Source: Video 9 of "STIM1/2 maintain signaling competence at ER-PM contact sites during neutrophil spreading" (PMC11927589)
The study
The authors delete the ER calcium-sensor proteins Stim1 and Stim2 in mouse myeloid cells, and study calcium signals, ER-plasma membrane contact sites, actin and cell shape in neutrophils on solid substrates.

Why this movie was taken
It is the Stim1/2-deficient half of a pair; Video 8 shows wild-type cells under the same conditions. Bone marrow neutrophils (Cebpa-cre; Stim1 fl/fl; Stim2 fl/fl) were labelled with the plasma membrane dye CellMask Deep Red, shown in grey, and added to poly-L-lysine-coated glass in 2 mM calcium. TIRF microscopy (100×) lights up only membrane very close to the glass. By the methods, a few cells were plated first to find the focal plane, and the bulk was added after 1 min. Single panel; one frame every 30 s; printed clock 00:00 to 18:00 (min:s, from the frame interval). Scale bar 10 µm. The caption does not explain the white arrowheads.

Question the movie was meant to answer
In neutrophils lacking Stim1 and Stim2, what membrane footprints are seen at the glass, and how do their size and shape change over time, if at all?

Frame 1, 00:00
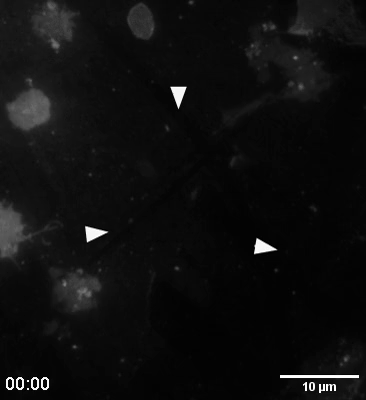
Neutrophils are built to stick and spread within minutes: a rounded cell touches down, actin polymerisation pushes its membrane outward, and the cell flattens, drawing on membrane held in folds and microridges. Poly-L-lysine holds cells by charge, so contact needs no specific integrin ligand, though engaging the surface can still trigger signalling. Normally STIM1 and STIM2 sense falling ER calcium, move to ER-plasma membrane contact sites and open Orai channels, and calcium entry can feed back on actin and adhesion. These cells lack both sensors, with 2 mM calcium outside, so the movie asks how their contact with the glass develops without them. CellMask marks plasma membrane, and TIRF shows only what lies within roughly 100-200 nm of the glass.

The few cells already attached, probably from the initial plating, are at different stages or in different states. One makes a smooth oval contact of about 3.3 by 4.7 µm and another a compact, rounded one of about 6 µm. Others have ragged, spiky margins, one with a thin membrane strand reaching outward, while a broad, dim, patchy footprint is more spread or less closely apposed. A very faint patch of about 2-3 µm and two small membrane fragments also lie on the glass near the centre. The arrowheads point at glass with no clear footprint, perhaps where later cells will land.

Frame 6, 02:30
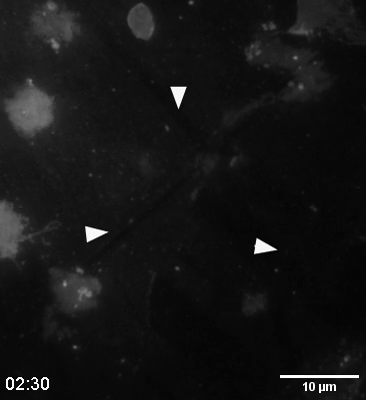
New cells are starting to make contact, and at least one attached cell can still enlarge its footprint without STIM1 and STIM2. A dim patch about 3 µm across, faint at 02:00 and clear by 02:30, forms below the right-hand arrowhead, and another emerges near the centre at 02:30. These are probably the undersides of neutrophils from the bulk addition settling close enough to be excited, with only part of the membrane tightly apposed. The faint patch beside the central one brightens at 02:30 but was already there at the start, so it is not clearly an arrival.

The compact, rounded cell holds its outline at first, then from about 02:00 its smooth rim turns ragged and its contact widens slightly, from about 28 to 31 µm². Short actin-driven protrusions may be pushing the edge out, though charge attraction could also be pulling surface folds onto the poly-L-lysine; a membrane dye cannot separate these.

The broad, patchy cell does the opposite: by about 02:00 it loses a dim lobe from one side, by retraction or by lifting out of TIRF range. The smooth oval contact and the spiky cell with its strand barely change, so growth is not uniform. The brief softening at 01:30 is focus, not retraction.

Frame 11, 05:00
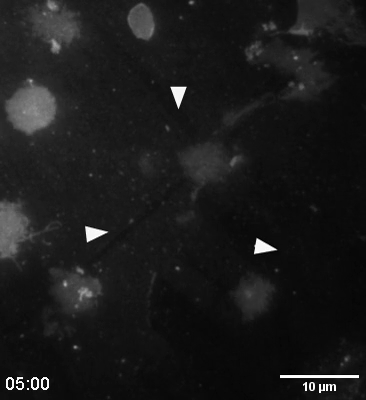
Two newly arrived neutrophils are now spreading over the glass, so cells lacking STIM1 and STIM2 can build a broad contact within minutes. The cell below the right-hand arrowhead widens from about 3 to 5.5 µm, mostly by 03:30-04:00 and more slowly afterwards. One of the faint central patches grows to about 6.5 by 5 µm, confirming it as a landing cell. Both enlarge in roughly all directions with fuzzy, uneven rims and no clear leading edge, as expected if cortical actin and charge attraction press folded membrane onto the poly-L-lysine all round. They are still dim, so close apposition may be incomplete.

The compact cell's ragged rim fills in to a nearly smooth circle with little further widening, so the raggedness was probably a transient stage of spreading. A small separate patch appears below the central cell at 05:00, either a new contact or part of that cell. The oval contact stays unchanged, and the arrowhead tips still mark glass without a clear footprint.

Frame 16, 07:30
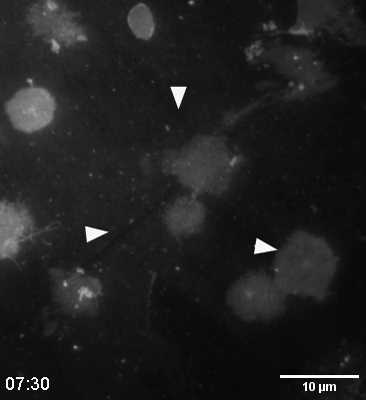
A neutrophil lacking STIM1 and STIM2 lands and spreads almost explosively at the right-hand arrowhead: it is a faint speck of 1-2 µm at 06:30, a footprint about 8 µm across (roughly 45 µm²) by 07:00, and little larger at 07:30. The visible edge therefore moved out at about 7 µm/min and the contact gained at least 1.4 µm²/s on average. Human neutrophils on antibody-coated glass reach about 3 µm²/s by active protrusion (PMC9455874), so actin protrusion alone could account for this, though membrane already spread just above the TIRF zone could also have dropped in. Either way, a large contact can form within 30 s without these sensors. The contact is broad, rounded and fairly even, with small corners but no clear leading edge.

Other cells spread more gradually. The cell below it widens to about 7 µm until the two meet, and the central cell reaches roughly 8 µm, pushing out a lobe on one side. The small patch beneath the central cell grows to about 5 µm, mostly between 06:00 and 06:30. It is probably a separate cell: the strand that seems to join the two includes a membrane fragment that was on the glass at 00:00, before either landed. The oval and compact contacts hold nearly steady. One arrowhead now clearly marks a landing site, supporting the earlier guess.

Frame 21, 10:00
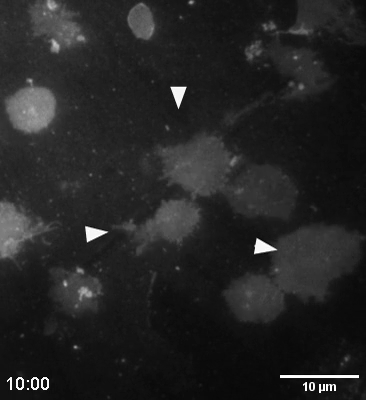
Neutrophils lacking STIM1 and STIM2 are now spreading unevenly rather than only as widening discs. The cell at the right-hand arrowhead grows from about 8 to 11.5 µm across (about 51 to 76 µm²), mostly after 08:30, by advancing a broad lobe on the side away from its neighbour. A flat, continuous front like this suggests branched-actin, lamellipodium-like protrusion, so these sensors are not required for directional extension.

The small cell below the central one changes abruptly: between 09:30 and 10:00 it gains a ragged, branched extension of about 5 µm, reaching the left-hand arrowhead. It may have protruded that fast, or an arm already held above the glass may have dropped into TIRF range. That arrowhead therefore marks a protrusion, not a landing site as I guessed.

Another cell first touches beside the central cell as a speck of about 1 µm at 08:00, is a dim patch at 08:30, and reaches about 9 by 7 µm by 10:00, repeating the rapid spreading. The central cell's rim becomes finely spiky, probably from short actin-filled projections, while the oval and compact contacts stay nearly unchanged.

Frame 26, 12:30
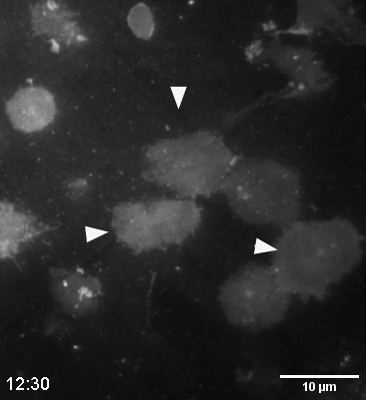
Neutrophils lacking STIM1 and STIM2 are converting ragged, irregular protrusions into broad, continuous contacts. At the left-hand arrowhead, the branched extension fills into a second lobe by 10:30. The gap between the lobes then closes by about 11:30, leaving an oblong footprint of roughly 12 by 6.5 µm that changes little afterwards. Branched actin probably pushes membrane between the first projections while folds already near the glass press down. The lobe's size and the lasting notch leave open a second cell landing alongside, so calling it a protrusion remains provisional.

The central cell also extends on one side, from about 9.5 to 11.5 µm, mostly before 11:30. Its edge runs over a dim membrane patch that was on the glass well before the cell had spread this far, so that patch is probably not the cell's own edge settling, and the advance is better read as protrusion.

The lowest of the spread cells grows most in proportion, from about 34 to 49 µm², and the cell beside the central one from about 49 to 61 µm². The right-hand cell has nearly stopped, as have the oval and compact contacts. Several cells therefore spread in bursts followed by plateaus, while others grow more steadily. A faint patch of about 2-3 µm is strengthening to the left of the central cells, and from 10:30 a very dim, shifting patch appears near the scale bar; both are possible arrivals.

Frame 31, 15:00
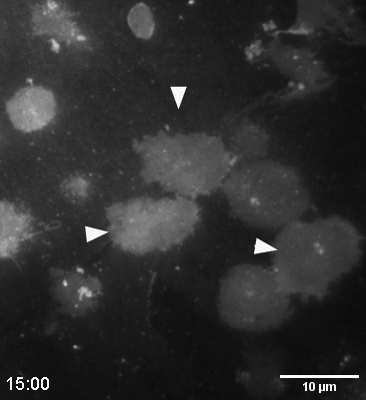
Neutrophils lacking STIM1 and STIM2 are now mostly consolidating their contacts, with small edge advances, while other cells keep landing. The oblong cell fills its remaining notch by about 14:00-14:30, giving a more continuous footprint roughly 12 µm long. That fits one cell smoothing its own margin, by actin-driven protrusion or settling membrane, and somewhat weakens the two-cell alternative without excluding it. The central cell pushes one ragged corner out about 1 µm by 13:30, then stalls, a small version of the burst-and-plateau pattern.

The lowest of the spread cells is the exception: it becomes smoother and rounder while growing steadily from about 49 to 57 µm². The cell beside the central one gains only about half a micron in length, and the right-hand cell holds its area. Bright spots near the middle of these two cells shift or intensify, perhaps membrane folds or dye-containing vesicles.

A faint contact appears at 14:30 above this central pair and reaches about 5 µm by 15:00, probably a new arrival. The dim footprint near the scale bar, faintly present since 10:30, slowly strengthens as more of that membrane comes close to the glass. The patch to the left grows only to about 3 µm, while the oval and compact contacts remain unchanged.

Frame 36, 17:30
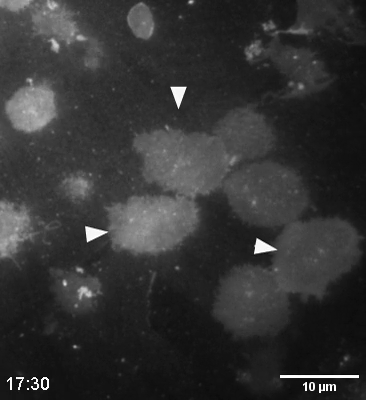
Neutrophils lacking STIM1 and STIM2 are still finishing their spreading, while the earlier arrivals mostly hold broad contacts. The newcomer above the central pair grows from about 5 to 7.5 by 6.5 µm, fastest by 15:30 and more slowly afterwards, and brightens as its underside probably settles closer to the glass. It is another burst followed by slowing.

The central cell, whose corner I described as stalled, starts advancing again: its notched upper-left margin fills by 15:30, a spike about 1-1.5 µm long appears at 16:00, and by 16:30 a continuous edge has replaced it. Probably a short actin-bundled projection is absorbed into a sheet-like protrusion, though a settling fold could look similar. The net gain is below 1 µm.

The lowest spread cell lengthens from about 8.5 to 9.3 µm with a ragged rim. The right-hand cell keeps its outline while its central bright spots dim sharply by 16:00 and return more weakly from 16:30 in nearly the same place, so folds or vesicles there probably move out of and back into the TIRF zone rather than being lost.

From 15:30 a dim, shifting patch becomes clear between the oval and compact cells, perhaps a weakly attached arrival. The oval and compact contacts remain stable.

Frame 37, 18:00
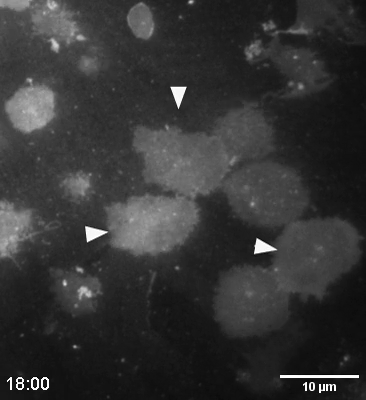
Neutrophils lacking STIM1 and STIM2 end the movie with mostly stable, broad contacts, and little changes in this last 30 s. The large footprints hold their outlines. The newest cell in the central group has a more ragged upper edge, displaced by no more than about 0.5 µm, so it has probably nearly reached its plateau.

The loosest contacts are the ones still changing. A dim patch between the oval and compact cells loses its diffuse upper part and becomes a rounder spot of about 2.5 µm, probably a weakly attached cell whose membrane shifts within or out of TIRF range. The very dim footprint near the scale bar seems to broaden, consistent with a late arrival settling.

Over 18 min, then, many of these cells spread in bursts to footprints of roughly 7.5-12 µm, while the oval and compact contacts stayed small. Spreading can proceed without either sensor; whether its speed or extent is altered needs the wild-type comparison.

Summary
Neutrophils attach to charged glass, then enlarge their contact as cortical actin probably pushes the edge outward and folded membrane flattens down. STIM1 and STIM2 normally couple falling ER calcium to calcium entry through Orai; these cells lack both sensors. At 00:00 only a few small, spiky or patchy contacts were present. Cells landed from about 02:00, and two were spreading by 05:00. A third grew from about 1-2 to 8 µm between 06:30 and 07:00, reaching about 11.5 µm by 10:00 with a broad lobe. From 10:00 to 12:30 a ragged, branched extension and a notched edge filled into continuous contacts. By 15:00 the right-hand cell and the one beside the central cell had plateaued and the oblong cell nearly so; the central and lowest cells still crept outward, and a newcomer kept spreading until about 17:30. In retrospect, the three arrowheads most likely point to the three widest-spreading cells: central, oblong and right-hand. Small compact and oval contacts hardly changed after 05:00. Calcium and actin were not imaged, so the driving force is inferred.

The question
The footprints range from an unchanged oval of about 3.3 by 4.7 µm, through a compact disc that grows from about 28 to 32 µm² (6 to 6.4 µm across), to broad contacts of 7.5-12 µm. The broad ones begin as dim spots or patches, enlarge over minutes with ragged or lobed margins, then become more continuous and plateau or slow. None of them collapses or becomes clearly polarised. Frames at 05:00, 10:00 and 15:00 show the growth; 18:00 shows the late slowing. The movie answers the descriptive question clearly for these cells. Against the wild-type field of Video 8, the mutant contacts end smaller: the five largest here cover about 63-84 µm², whereas three well-separated wild-type cells cover about 107, 149 and 189 µm². One late wild-type lander passes 100 µm² within a minute of first contact, while the fastest mutant cell reaches about 50. This suggests that spreading can start quickly without STIM1 and STIM2 but stops earlier. It is one field each with few cells, so altered extent or frequency needs counts across many cells.

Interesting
Some footprints jump in size within one 30 s frame, while others grow gradually. Cells may spread partly above the TIRF zone and then drop, or release stored membrane suddenly; neutrophil surface microridges hold a large membrane reserve (PMC6471475). I am confident of the jump, not its cause; faster TIRF with interference reflection, a volume view and an actin reporter would separate these.

Large neighbours abut, and the central and oblong cells keep a narrow gap between them. The right-hand cell's lobe also advanced away from its neighbour. Contact may locally restrain protrusion, though crowding by chance is possible; my confidence is low. Micropatterned cell pairs, compared with single cells, would test it.

The broad, patchy cell present from the start loses a dim lobe on one side by about 02:00, beside bright membrane spots that stay on the glass throughout. The outer end of its long strand fades gradually between about 10:00 and 14:00, while the inner part persists to 18:00. This could be retraction that leaves adherent membrane behind, or lifting out of TIRF range. I am moderately sure of the withdrawal; combined TIRF and epifluorescence, followed by electron microscopy, would decide.

